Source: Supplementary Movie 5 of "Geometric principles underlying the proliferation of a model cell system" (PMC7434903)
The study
The authors grow wall-less variants (L-forms) of the bacterium Bacillus subtilis in agarose microfluidic channels of different widths, and film their growth, chromosome arrangement and division. L-forms divide without the usual FtsZ-based division machinery.

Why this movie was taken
It is one of the examples of L-forms in wide channels. Walled B. subtilis cells are about 0.85 µm wide; the channel here is 1.4 µm wide (Chip No. 6) and about 1.6 µm high. Channels open at one or both ends into gutters carrying fresh medium. Strain 4739 carries HU-GFP, a fluorescent DNA-binding protein that marks the chromosomal DNA (nucleoids). No DNA replication inhibitor is mentioned for this movie. Single panel: HU-GFP (green) merged with bright field (grey). Fluorescence in the related still figure was deliberately saturated to show dim features. 5 min between frames, 44 frames; no clock is printed. Experiments were normally at 32 °C. The caption gives a 5 µm scale bar, but none is evident in the first and last frames.

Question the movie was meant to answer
How are the nucleoids arranged along an L-form growing in a wide channel, and how does this relate to the shape of the cell over time?

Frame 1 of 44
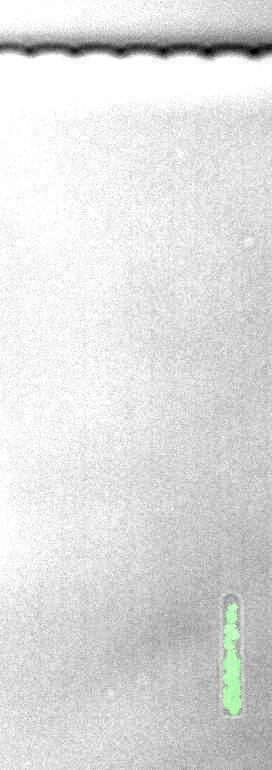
A single *Bacillus subtilis* L-form is growing here without the peptidoglycan wall that normally gives this species its rod shape. Its membrane encloses the cytoplasm and several chromosome copies, and turgor and growth press that soft envelope against the agarose, so the channel is probably what imposes the elongated form. Walled cells set their own diameter through guided wall synthesis, segregate sister nucleoids along the long axis and divide between them with FtsZ. L-forms in other work divide without FtsZ, when excess membrane synthesis raises surface area relative to volume and lets the cell deform and pinch irregularly. The 1.4 µm channel, wider than a walled cell, tests whether confinement alone still lines chromosomes up in single file, or whether the extra width lets them lie side by side.

The cell is now a straight, round-ended cylinder, roughly six times longer than wide, with no visible constriction in its outline. HU-GFP runs almost its whole length, so the cell holds a crowded series of nucleoids, probably many genome copies. The DNA is narrower and notched toward one end, beneath a small DNA-poor cap, and fills nearly the full width toward the other. Saturated display may hide gaps between nucleoids, so they cannot be counted reliably.

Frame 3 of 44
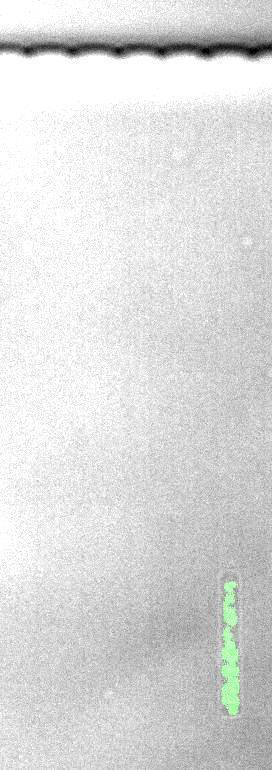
The L-form is growing by lengthening, not swelling: over 10 minutes it extends by about 18% while its width barely changes. The agarose walls probably block sideways expansion, so new membrane and cytoplasm can add only length. One end stays put while the other advances toward the gutter, so that fixed end may abut a closed channel end or be held by friction; one moving end does not by itself mean tip growth.

The HU-GFP mass lengthens in step with the cell, and the DNA-poor cap persists at the advancing end. A notch in the DNA deepens into a narrow neck and moves away from the fixed end almost as far as the tip does, more than evenly spread growth would carry it. Volume is therefore not being added only at the tip, but the chromosomes must also be shifting within the cell, so a DNA landmark cannot locate growth exactly. Replication may contribute to the spacing. Indentations on both flanks hint at staggered nucleoids, especially toward the advancing end, but the envelope shows no matching constriction, so this is not division.

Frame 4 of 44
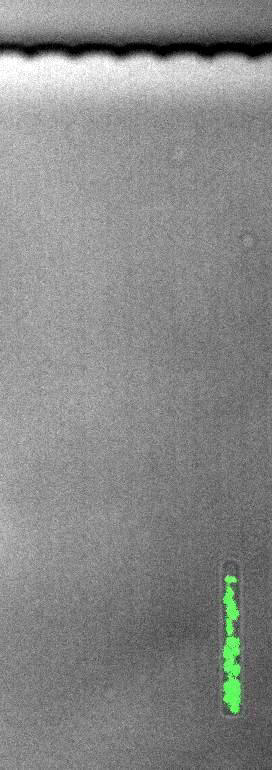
The L-form keeps lengthening at nearly constant width, and its crowded DNA now resolves into distinct clumps. The advancing end moves further toward the gutter while the other end holds position. HU-GFP gains less length than the envelope, so the DNA-poor cap enlarges, and cytoplasm and membrane there seem to be moving ahead of the chromosomes for the moment.

A small nucleoid clump near that cap is joined to the rest by only a thin bridge. Behind it, the DNA slants across the cell, narrows to a strand, then broadens into lobed masses separated by partial clefts. Growth, replication and segregation could each be spacing the chromosomes. The bright-field background darkened sharply here, so part of the clearer separation may be display contrast.

The lobes alternate between flanks, which supports staggered nucleoids that use the extra width, though they could be folds of one chromosome. The envelope remains unconstricted, so the DNA is separating without division.

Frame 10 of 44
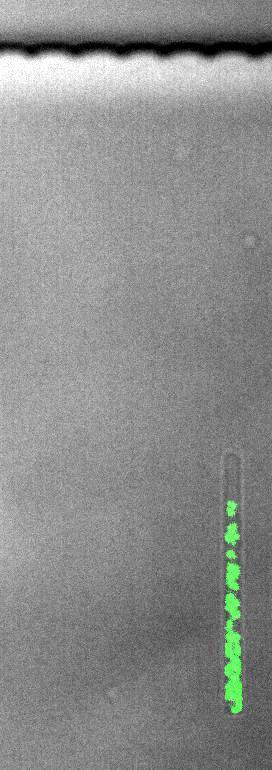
The L-form has grown to about 1.7 times its earlier length in 30 minutes, still at channel width, and its chromosomes are thinning out into a file of separate clumps toward the advancing end. HU-GFP spans only about 1.5 times its former length, while the DNA-free cap more than triples, with a marked gain late in the interval. Uniform stretching alone would not enlarge the cap this much, so either the front adds more volume or the chromosomes lag as cytoplasm flows past them; this weakens the earlier idea of strictly proportional spacing.

Separation is not one-way: the small leading clump rejoins its neighbour, then clear gaps open behind the leading nucleoids. Their shapes change between frames, one briefly curling, so they are probably mobile and loosely folded. Toward the fixed end, the DNA stays packed across nearly the full width with offset lobes. The envelope shows no constriction beside any gap, so chromosome spacing alone has not triggered division.

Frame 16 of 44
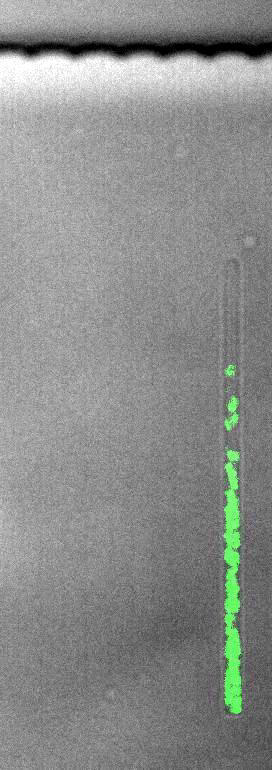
The L-form is growing nearly exponentially along the channel: it lengthens by about 10% every 5 minutes, reaching roughly 1.7 times its earlier length, so the advancing end speeds up as the cell gets longer. A growth rate that scales with length favours envelope addition along much of the cell over a fixed growth zone at the tip, though water uptake could add volume too.

The chromosomes do not simply follow this growth. The separated clumps described earlier largely merge back into a lobed, zigzag chain, so that file was temporary. The DNA-free cap roughly doubles over the first 20 minutes, then stops enlarging as leading nucleoids break away and keep pace with the tip. Perhaps losing entanglement with the DNA behind frees them to spread into the empty cytoplasm or be carried forward.

Small nucleoids now sit in single file at the front, while the rear DNA stays packed across most of the width. The envelope is still unconstricted, even beside wide DNA gaps.

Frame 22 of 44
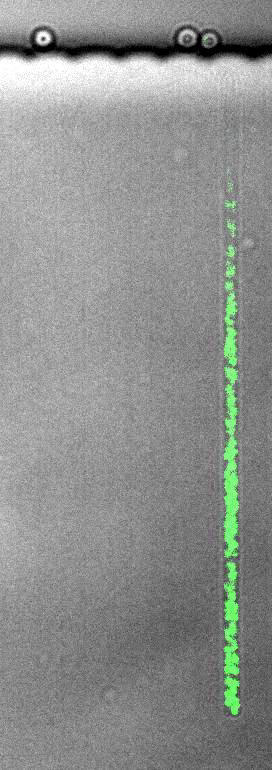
The L-form outgrows its channel over this interval. It keeps lengthening about 9% every 5 minutes, without visible constriction, until its tip reaches the gutter after 20 to 25 minutes. Round, membrane-bound bodies then appear in the gutter beside the mouth, nearly all without HU-GFP and one faintly positive. DNA-free bodies are what this cell would release first, because its DNA-free cap leads the way out, and rounding up once agarose no longer forces a cylinder fits confinement setting the shape. Shedding was not caught, however; the first bodies lie to one side of the mouth, so medium could have moved them or carried them from other channels.

Before the tip arrives, the leading nucleoid advances slightly faster than the tip, shrinking the DNA-free cap. Passive carriage alone cannot explain that, so released chromosomes probably spread into the empty cytoplasm. The foremost ones are no longer visible near the mouth at the end, while nucleoids behind keep advancing, suggesting that they left the channel, although their signal is dim there.

Earlier gaps fill with trailing nucleoids, and the rear DNA, previously packed nearly across the cell, becomes a more broken, beaded chain with offset lobes. Elongation therefore thins the side-by-side packing, but single file is established only toward the front.

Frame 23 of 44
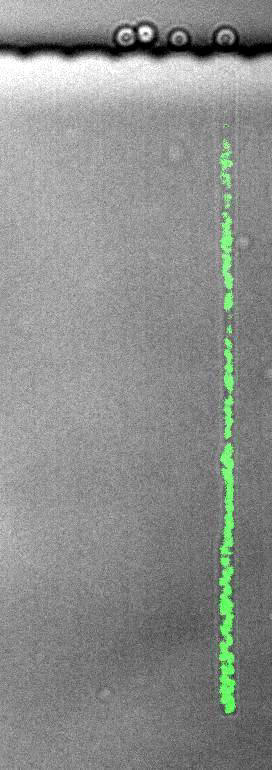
The L-form begins to narrow along its middle while its front is drawn toward the mouth. Its outline, channel-wide throughout 5 minutes earlier, shrinks to about three-quarters of that width over a long mid-cell stretch, pulling in mainly from one flank, while the part toward the fixed end still fills the channel. This is the first change in envelope shape since the tip reached the gutter, and it comes as a long, shallow thinning, not a local pinch.

HU-GFP follows the same pattern. Its front advances by roughly a tenth of the column's length, while DNA near the fixed end hardly moves, so the middle is being stretched. The DNA there narrows from nearly channel-wide blocks to a thin chain with a gap, and a broad mass remains just ahead of it. Toward the rear, a narrower zigzag with alternating lobes persists inside a full-width outline, so part of the rearrangement comes from lengthening alone.

The bodies in the gutter have changed number and position, so medium probably moves them, and one lies opposite the mouth. The whole agarose field also shifts sideways slightly in this interval, so a surge of medium or a mechanical disturbance could be pulling on the protruding end; neither is measured here.

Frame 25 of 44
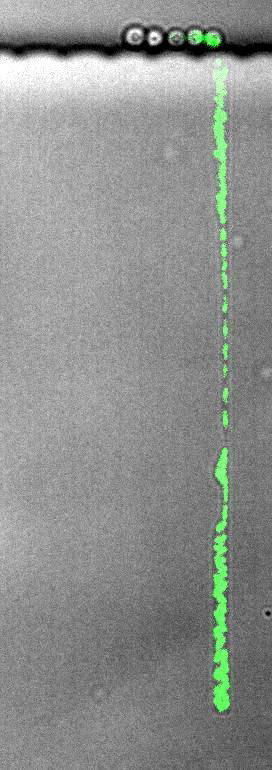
The L-form is being stretched: its middle is drawn out into a long tube about half the channel's width while its DNA-rich front is carried to the mouth. In the first 5 minutes the front edge of the thin stretch advances two to three times farther than the recent growth rate would carry it, yet DNA near the fixed end does not move. Growth pushing from behind therefore cannot be the whole cause; a pull at the mouth, from medium dragging on exported material or from outflow, is more likely. In the next 5 minutes HU-GFP-bearing bodies appear outside, joining bodies that mostly lacked DNA. That order matches a DNA-free cap leaving first and chromosomes following, although the crossing itself is not seen.

Mid-cell, a fairly thick chain narrows along one flank, then breaks into small, quite regularly spaced nucleoids, and the envelope narrows around them. The tube leaves no room for side-by-side chromosomes, so here cell width sets the single file. Behind it lies a wedge-shaped mass at nearly full width, and behind that a second, shorter neck.

The rear DNA stays broad and zigzagged inside a full-width outline, and the front is broad too. Single file is therefore no longer a feature of the front, as earlier noted.

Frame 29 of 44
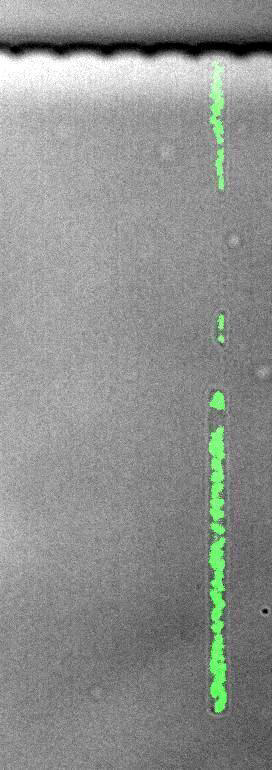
The L-form divides without a wall or an ordered septum, its drawn-out middle breaking into separate pieces. Over the first 10 minutes the tube thins further and then gives way, leaving four outlined bodies: a front piece still reaching the mouth, two small fragments, and a long rear cell with a newly rounded tip. No envelope is visible in the widest gaps, though a fine membrane tether could be missed. One long thread thus yields several pieces, not two equal daughters, each with whatever DNA it enclosed.

Not every narrowing is committed to division. The neck behind the wedge-shaped mass fills out by the time the tube breaks, and its DNA joins a broad zigzag again. The rear DNA has already begun to widen and draw back before the break, so tension was probably easing.

The fragments then reshape as soft, wall-less bodies should. The one next to the rear cell shortens from a strand into a plug spanning the channel, and the rear cell, regrowing by about 5% every 5 minutes, reaches it and pushes it ahead. The smaller one rounds slightly and barely moves.

The front piece's tail withdraws toward the mouth without its DNA broadening to match, so it is probably leaving the channel. HU-GFP-bearing bodies gather in the gutter, then disappear, probably carried off by medium.

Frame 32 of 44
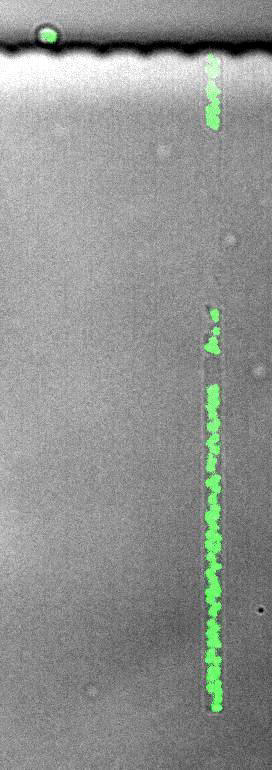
The rear cell grows back into the vacated channel, pushing a plug-like fragment ahead of it until that meets the smaller stranded one. Its front advances so that the cell lengthens 6-7% per 5 minutes, then under 4% once the two fragments touch, so the stranded one may resist. That fragment scarcely shifts, but its DNA broadens, suggesting that it is squeezed lengthwise. The line just behind the plug's DNA marks the boundary with the rear cell; whether the two fragments fuse where they touch cannot be told.

Behind that boundary, the rear cell's own DNA-free cap grows by more than half at full channel width, so cytoplasm alone holds the envelope open. Its chromosomes stay in a lobed zigzag as the cell lengthens, again lagging behind the tip as they did before the break.

The front piece keeps withdrawing unevenly, and its DNA thickens, thins, then ends short and broad. It is therefore not only sliding out: elastic recoil of a stretched piece probably contributes too. A round HU-GFP-bearing body drifting along the gutter may be an exported piece, but its release is not seen.

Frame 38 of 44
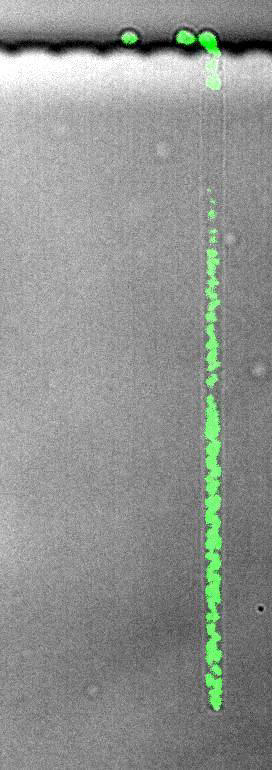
The rear cell now grows like a piston, driving the two small fragments along the channel and out of the mouth. Its front speeds up, so that the cell lengthens by about 8% per 5 minutes at first and 10-11% later; resistance was brief, and even growth along a lengthening cell would give such acceleration. The fragments travel together as two compact clumps in their own outlines, directly ahead of the rear cell's tip. The front piece meanwhile stops withdrawing and hardly moves until they reach it after 25 minutes, so whatever drew it out earlier is no longer acting. Five minutes later HU-GFP bridges the mouth into a round body outside. That is the clearest evidence yet for export and rounding up, and the DNA still inside is probably the fragments'.

The rear cell's DNA-free cap more than triples, so its chromosomes again lag behind its envelope. Its foremost DNA thins into small, sometimes staggered clumps and a tapering file, while broader zigzags persist toward the fixed end. The outline stays at channel width beside this file, so a narrowed cell forces single file but is not required for it; low local DNA density may suffice.

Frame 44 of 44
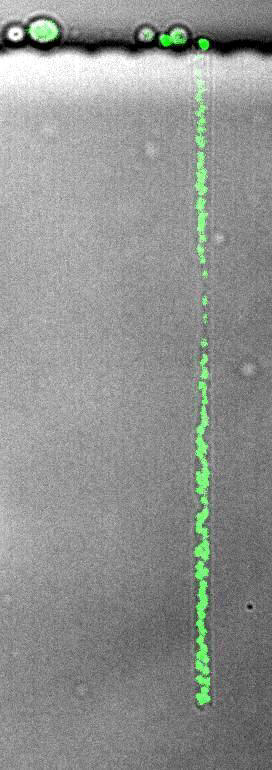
The rear cell repeats the earlier cycle: it fills the channel, probably exports its front and is then drawn thin. Once the stranded pieces clear the mouth, its leading HU-GFP advances about 12%, then 8%, per 5 minutes, reaching the outlet within about 15 minutes. The first jump slightly exceeds the cell's recent growth, so leading nucleoids probably also spread into the DNA-free cap.

Round bodies, many HU-GFP-positive, accumulate at the outlet, consistent with continuing export, though other channels could contribute. In the last 5 minutes most of the cluster disperses, and the cell's middle narrows abruptly from channel width to roughly half of it, with only a few separated nucleoids inside. Broad DNA ahead of this tube shifts far toward the mouth while DNA at the fixed end hardly moves, so the cell is again being stretched much faster than it grows. Medium dragging on attached material could explain both, as could rapid outflow; the agarose itself also shifts sideways, as it did when the first stretching began. No break is seen.

Rear gaps open and close, then much of the zigzag narrows toward single file, with offset lobes persisting near the fixed end. Channel width permits side-by-side packing, but stretching and DNA density decide whether it lasts.

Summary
A wall-less *B. subtilis* L-form grows as a soft, membrane-bound cylinder, probably held in shape by the agarose. From 0 to about 95 min it lengthens mainly toward the gutter, by about 9-10% per 5 min for much of that time, without visible constriction. Its HU-GFP-marked chromosomes loosen from a crowded mass into lobes and clumps, but a DNA-free cap opens ahead of them by 45 min. The tip reaches the gutter at about 95-100 min. From 110 min the middle of the cell narrows, and by 120 min it is a tube about half the channel's width holding a single file of nucleoids. By 130 min it has broken into a front piece, two small fragments and a long rear cell, so the cell has very probably divided. The rear cell refills the channel and pushes the fragments toward the outlet. By 185 min HU-GFP bridges the mouth into a round body, which supports export and rounding up once confinement ends. At 215 min more HU-GFP-positive bodies lie outside and the middle of the rear cell has narrowed again, so the cycle may be repeating.

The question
The movie answers this fairly directly. Where DNA is dense in a channel-width cell, nucleoids form a broad, lobed zigzag with staggered masses (frames 1, 10 and the rear of 29). Where the cell is drawn into a narrow tube, they become separated and quite regularly spaced in single file (mid-cell in frames 25 and 44). Single file also appears at full width where DNA is sparse (the fronts of frames 10 and 38). Extra width therefore permits side-by-side packing without enforcing it, while narrowing removes it. A companion movie of L-forms in 0.8-1.0 µm channels shows fairly regular single-file nucleoids, consistent with width being important. Cell shape is not dictated by DNA: the envelope stays cylindrical beside gaps and in the DNA-free cap. Saturated HU-GFP hides nucleoid number, and fine membrane tethers could be missed.

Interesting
First, chromosomes lag behind the envelope, leaving a DNA-free cap in the original cell (frames 4-16) and again in the rear cell (frames 29-38). Volume may be added faster at the front, or cytoplasm may move past entangled DNA. The lag is clear; its cause is uncertain. Tracking membrane marks, cytoplasmic particles and labelled origins would separate these.

Second, the cell thins and breaks only after its front reaches the outlet (frames 23-27). The front moves two to three times faster than growth would carry it while the rear stays still, so the cell is probably pulled by outflow or by drag of medium, making this division largely mechanical. A second neck relaxes without dividing. I am fairly confident of division and stretching, but not of the force. A membrane dye, with medium flow varied or stopped, would test this.

Third, nucleoid separation is reversible: clumps part and then rejoin (frames 4-16), and later gaps close. Chromosomes may be mobile and lack the ordered segregation of walled cells. I am fairly confident of the rearrangement, though saturation could exaggerate it. Unsaturated imaging with origin and terminus labels, with and without replication blocked, would show whether sister chromosomes truly mix.

